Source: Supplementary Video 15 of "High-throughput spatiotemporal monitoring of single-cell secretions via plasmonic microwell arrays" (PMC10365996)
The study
The authors build a label-free sensor, a gold film with nanometric holes under an array of open microwells, and use it to follow antibody (IgG) secretion from single cells. Here the cells are clonal mouse hybridoma cells (anti-CD45.1).

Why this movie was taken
It belongs to the part on secretion and cell division, in which mother and daughter cells are filmed separately. This file shows the two daughter cells of one division. It is the optical (transmitted near-infrared light, greyscale, no fluorescent marker) view; the matching secretion map is a separate video. The chip surface carries protein A/G to capture IgG. The yellow line is the cell boundary found by a machine-learning tracking algorithm. One microwell is shown; the paper gives well diameter as 200 µm. There is no scale bar. The printed clock runs from 0 to 270 min over 28 frames, about 10 min apart; how its zero relates to the division is not stated.

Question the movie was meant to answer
What do the daughter cells' shape, position and outline do during the period in which their secretion is measured?

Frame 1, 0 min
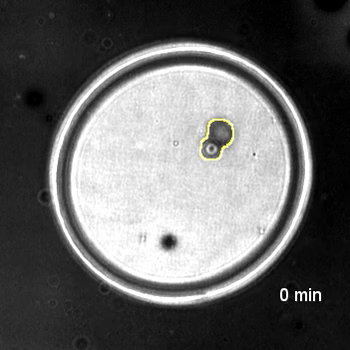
Two hybridoma daughter cells lie against each other on the floor of an open microwell, still paired after the division that made them. A hybridoma is a B cell fused to a myeloma cell: it divides without limit and, as a clonal line, makes a single antibody, here anti-CD45.1 IgG. Its rough ER and Golgi load IgG into vesicles that fuse with the plasma membrane continuously, without needing a trigger. Released IgG diffuses through the medium, and protein A/G on the gold captures some of it by the Fc region. The experiment asks how much each daughter secretes after division; this label-free view supplies their shape and position, not their secretion.

At clock 0 a single outline encloses both cells, with a waist where they meet, so they are touching or nearly so. Whether a midbody bridge still joins them cannot be resolved. The cells look unequal: one is broader and evenly grey, while its sister is smaller with a bright ring around a dark centre, as expected if it is rounder and bends light like a small lens. That could reflect unequal size, different adhesion or different height above the focal plane. Neither has visible protrusions, which fits weakly adherent, lymphoid-derived cells.

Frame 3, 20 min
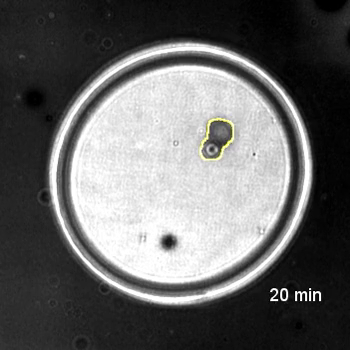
The two daughter cells stay paired for 20 min, with no sign of crawling apart, blebbing or preparing to divide again, but the smaller one is not quite static. Its bright ring dims a little while its dark centre deepens, whereas its sister stays grey and keeps its outline to within tracking variation. The smaller cell is probably flattening or settling slightly as it relaxes from division; a small change in its tilt or height would look the same.

Loose cells of this size resting in still medium would be expected to jitter by several micrometres over this time, so the pair is probably held lightly to the floor and to each other. Sister-cell adhesion, a leftover midbody, or surface IgG gripping protein A/G could each do this, and the view cannot separate them. Hybridomas that secrete IgG do carry some on their surface [PMC4552657].

Although the sisters touch, the matching secretion map shows the first captured IgG mostly beside the smaller cell, on the side away from its sister. So the smaller cell is probably already secreting, and position separates the two sources at least in part.

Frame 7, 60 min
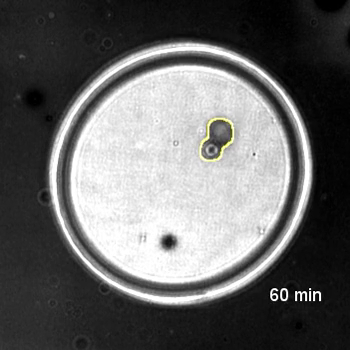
The two daughter cells still rest against each other after an hour on the clock, while the smaller one slowly broadens. Its ring widens slightly and its part of the outline gains about 6% in area between 20 and 60 min; its sister stays grey and much the same size. The waist between them persists.

This longer stillness strengthens the case that the pair is held in place, though not by what. The smaller cell's broadening is more than growth alone would give: a hybridoma cell that doubles its volume in roughly 12 to 24 hours would widen by only about 1% in 40 min. It is probably flattening gradually, although tracking variation contributes. Neither cell shrinks, blebs or breaks up, so there is no visible sign of death.

The secretion map shows captured IgG beside the smaller cell more than doubling over these 40 min, so this quiet-looking cell is very probably releasing antibody. Beside the larger cell's far edge, a faint signal appears at 50 min and is gone at 60 min, as that edge draws back slightly and returns. The map reads only outside the cells, so even tiny edge movements can uncover or hide captured IgG.

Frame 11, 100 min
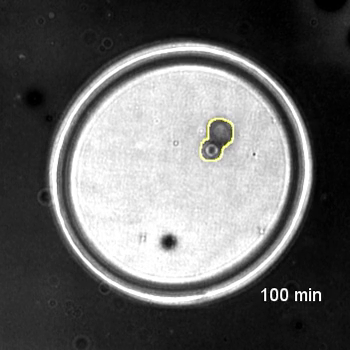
The two daughter cells remain in contact, with the waist intact, but the larger one now flickers slightly between two looks. At 70 and 90 min its paler core is a little brighter and its outline about 4 to 5% smaller than at 60, 80 and 100 min. Such small, reversible tightenings could be cortical actomyosin pulses or slight changes in height; at 10-min sampling they are only just above tracking variation.

The smaller cell keeps a ring around a dark centre, but the ring has gradually widened, lost contrast and shifted about 1 µm away from its sister since clock 0. Slow flattening or settling fits this better than a sudden change. Its persistent ring makes brief mitotic rounding, which many cells lose within about an hour of dividing, an incomplete explanation; lymphoid cells can stay round throughout interphase.

Even normal growth over 100 min would widen a cell by only about 2 to 3%, roughly half a micrometre. Yet these still-looking cells are active: the secretion map shows IgG beside the smaller cell nearly doubling from 60 to 100 min. Beside the larger cell's far edge, IgG shows at 90 min and vanishes at 100 min as the edge retracts and returns, so the map under-reports that daughter while its body covers the sensor.

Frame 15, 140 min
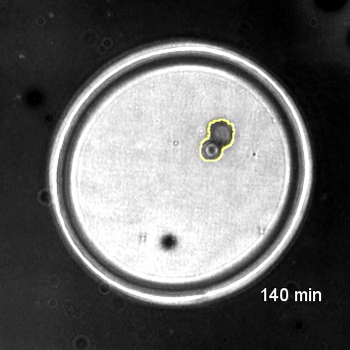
The larger daughter goes through a brief, clear bout of tightening at 130 min and has mostly relaxed by 140 min. Its core brightens slightly at 120 min; at 130 min the cell shows a distinct pale disc inside a darker rim, and its end away from the sister narrows by 2 to 3 µm into a low point. By 140 min the body is grey and blunt-ended again, with only an uneven edge left. The smaller cell keeps its ring and dark centre and the well floor does not change, so the event belongs to the larger cell alone.

A contraction of actin and myosin beneath the membrane could draw the cell in and thicken it, so that it focuses more light, and then let go within 10 min. A slight roll or a lift off the floor could look similar. Neither cell is shrinking steadily or re-entering division, and the contact between them holds.

The secretion map shows IgG beside the larger cell's far edge at 120 and 130 min and less at 140 min. That follows the edge drawing back and returning, so it need not mean that release rose and fell.

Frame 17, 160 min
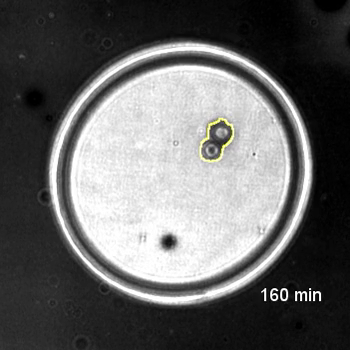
The larger daughter abruptly tightens again between 150 and 160 min, more strongly than at 130 min, while its sister stays as it was. Its grey body gains a bright centre inside a broad dark rim, and it narrows by about 1 to 2 µm. Because the smaller cell and the well floor look the same, a focus shift of the whole view is unlikely.

The cell has probably drawn in and become rounder and thicker, so that it focuses light more strongly. Actomyosin tightening of the cortex could do this within 10 min, as could partial release from the floor. Early shrinkage before death is possible too, though the cell has not broken up. The end away from the sister again comes to a point, as it did at 130 min; a feature that returns in the same place is more likely a small bulge of the cell than a tracking error.

The sisters' contrasting looks are thus at least partly due to shape or height. The pair stays joined. In the secretion map, captured IgG steps up beside both cells between 140 and 150 min, before this change, and barely rises from 150 to 160 min, so this bout does not coincide with a visible burst of release.

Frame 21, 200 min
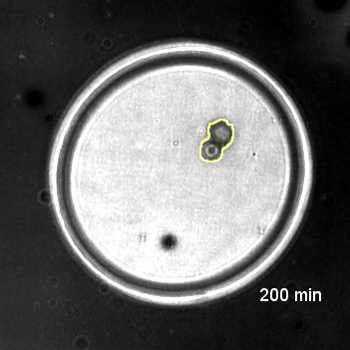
The larger daughter stays tightened for about half an hour, wavering, and then eases partway back, so the change seen by 160 min is partly reversible. Its bright centre dims and becomes a ring at 170 min, brightens again at 180 to 190 min, and is only a pale patch in a greyer body by 200 min. The onset took at most 10 min; relaxation came mainly in the last 10. The cell is still slightly smaller and darker-rimmed than in the first two hours.

A cortical actomyosin contraction that is held, pulses and then relaxes would fit this, with the cell settling and flattening again. A small lift off the floor and gradual settling would explain the wavering less well. Partial recovery counts against terminal shrinkage, but does not exclude early death, because dying cells can also contract repeatedly. Rounding for another division is unsupported.

The point at its far end is blunter, so any bulge there has not grown. The smaller daughter keeps its ring, and the pair stays joined. In the secretion map, IgG beside the smaller cell rises overall through this bout, with no jump or halt that marks it.

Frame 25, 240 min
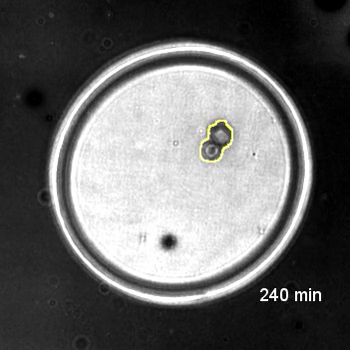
The larger daughter goes through its strongest bout of shape change and comes out smaller, while its sister keeps its ring. By 210 min its body is mottled, with an intense bright centre; at 220 min the cell is about 2 µm narrower and the bright spot has become a streak along its length. By 230 min the streak has shrunk to a patch and the cell has shortened, and by 240 min it has a smooth pale centre but has not widened again: its outline encloses about 12% less area than at 200 min.

A streak suggests that the cell was briefly drawn into a ridge, which focuses light along a line. Repeated, changing shapes fit bouts of actomyosin contraction better than simple lifting and settling, though rolling could contribute. The streak is unlikely to be a chromosome plate, since the cell neither swelled and rounded nor divided.

The lasting shrinkage and dark rim keep early death possible. However, the apoptotic cell filmed in the same study breaks into many bright lobes and stays that way, whereas this cell is smooth again 30 min after becoming mottled. A small dark knob stands at its far end, where the cell came to a point before, so it is probably a real bulge.

Between 220 and 230 min the secretion map gains a faint halo around both cells. The halo coincides with the end of this bout, but its source cannot be assigned to one sister.

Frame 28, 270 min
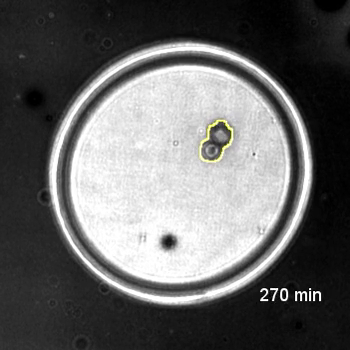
The larger daughter settles in its contracted state: for 30 min its outline and pale centre hold nearly steady. It stays about 17% smaller in outline than in the first hour, with a dark rim instead of the even grey it began with. Steady cortical tension in a rounder, thicker cell would explain this, but so would a loss of volume in a dying cell; without a viability marker the two cannot be told apart. It has not broken into lobes as the study's apoptotic cell does. The knob at its far end keeps its place and size, which fits a fixed bulge better than an active bleb, since blebs usually retract within minutes.

The smaller daughter has changed only slowly: over 270 min its ring has widened, lost contrast and shifted about 1.5 µm away from its sister, as gradual flattening or settling would do. The sisters never separate, migrate or divide.

Captured IgG beside the smaller cell still increases in the secretion map to 270 min, so antibody is still accumulating after the larger cell's bouts. The signal is strongest beside the smaller cell, but IgG under the cells is hidden, so this does not prove that it secretes more.

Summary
Hybridoma cells, B cell–myeloma fusions, make IgG in the rough ER and release it continuously through Golgi-derived vesicles. Protein A/G on the gold captures some of what diffuses away. This unlabelled view shows the secreting cells' shape and place; the matching secretion map shows the captured antibody.

The two daughters stay in contact at one spot from 0 to 270 min. The smaller one changes slowly: its ring widens, loses contrast and shifts about 1.5 µm away from its sister, probably as the cell flattens or settles. The larger one flickers slightly in the first two hours, tightens briefly at 130 min, and tightens again by 160 min, this time for about 30 min before partly relaxing by 200 min. A stronger bout at 210–230 min draws its bright centre into a streak. It then stays about 17% smaller in outline than in the first hour, with a dark rim and a small knob, to 270 min. Cortical actomyosin contraction probably drives these bouts, but rolling, lifting or early death remain possible.

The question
The movie answers this well for position and shape. The pair never separates, crawls or divides. The larger daughter reshapes at 130, 160–190 and 210–230 min and ends smaller, while its sister broadens slightly. The outline is less informative about each cell: one line encloses both throughout, so their separate areas depend on where the waist is cut. Its knob is real cell material, dark like the rest of the rim. Height and viability are not measured, and the start relative to division is unknown.

The secretion map shows that captured IgG accumulates overall from about 10–20 min to 270 min, first and most strongly beside the smaller cell. It steps up between 140 and 150 min, before the 160 min bout, and gains a faint halo around both cells at 230 min, during the last one. Beside the larger cell, the signal in the first 150 min rises when its edge retracts and falls when it returns, so shape changes partly gate what the sensor can read there.

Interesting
The sisters behave differently: only the larger contracts, in bouts of increasing strength. Unequal inheritance, attachment or health could explain this. A second daughter pair in the study has the same contrast of a small ringed cell and a larger grey one, but its larger cell shows no streak. I am confident of the difference but not of its cause. Imaging many sister pairs with an actin or myosin reporter, with and without blebbistatin, would test contraction.

The larger daughter ends contracted, with a lasting loss of outline area. This could be cortical tension or early death; my confidence in either is low, although it does not break into lobes as the study's apoptotic cell does. Annexin V, a membrane-impermeant DNA dye and longer filming would separate them.

More IgG is captured beside the smaller daughter. I am confident of that pattern but not that it secretes more, because the larger cell covers more of the sensor. Separating the sisters into neighbouring wells and measuring each would test it. The anchor that keeps them together for at least 270 min is also unknown: a leftover midbody, adhesion molecules or surface IgG held by protein A/G could do it. A midbody marker, and chips with protein A/G blocked by irrelevant IgG, would distinguish these.

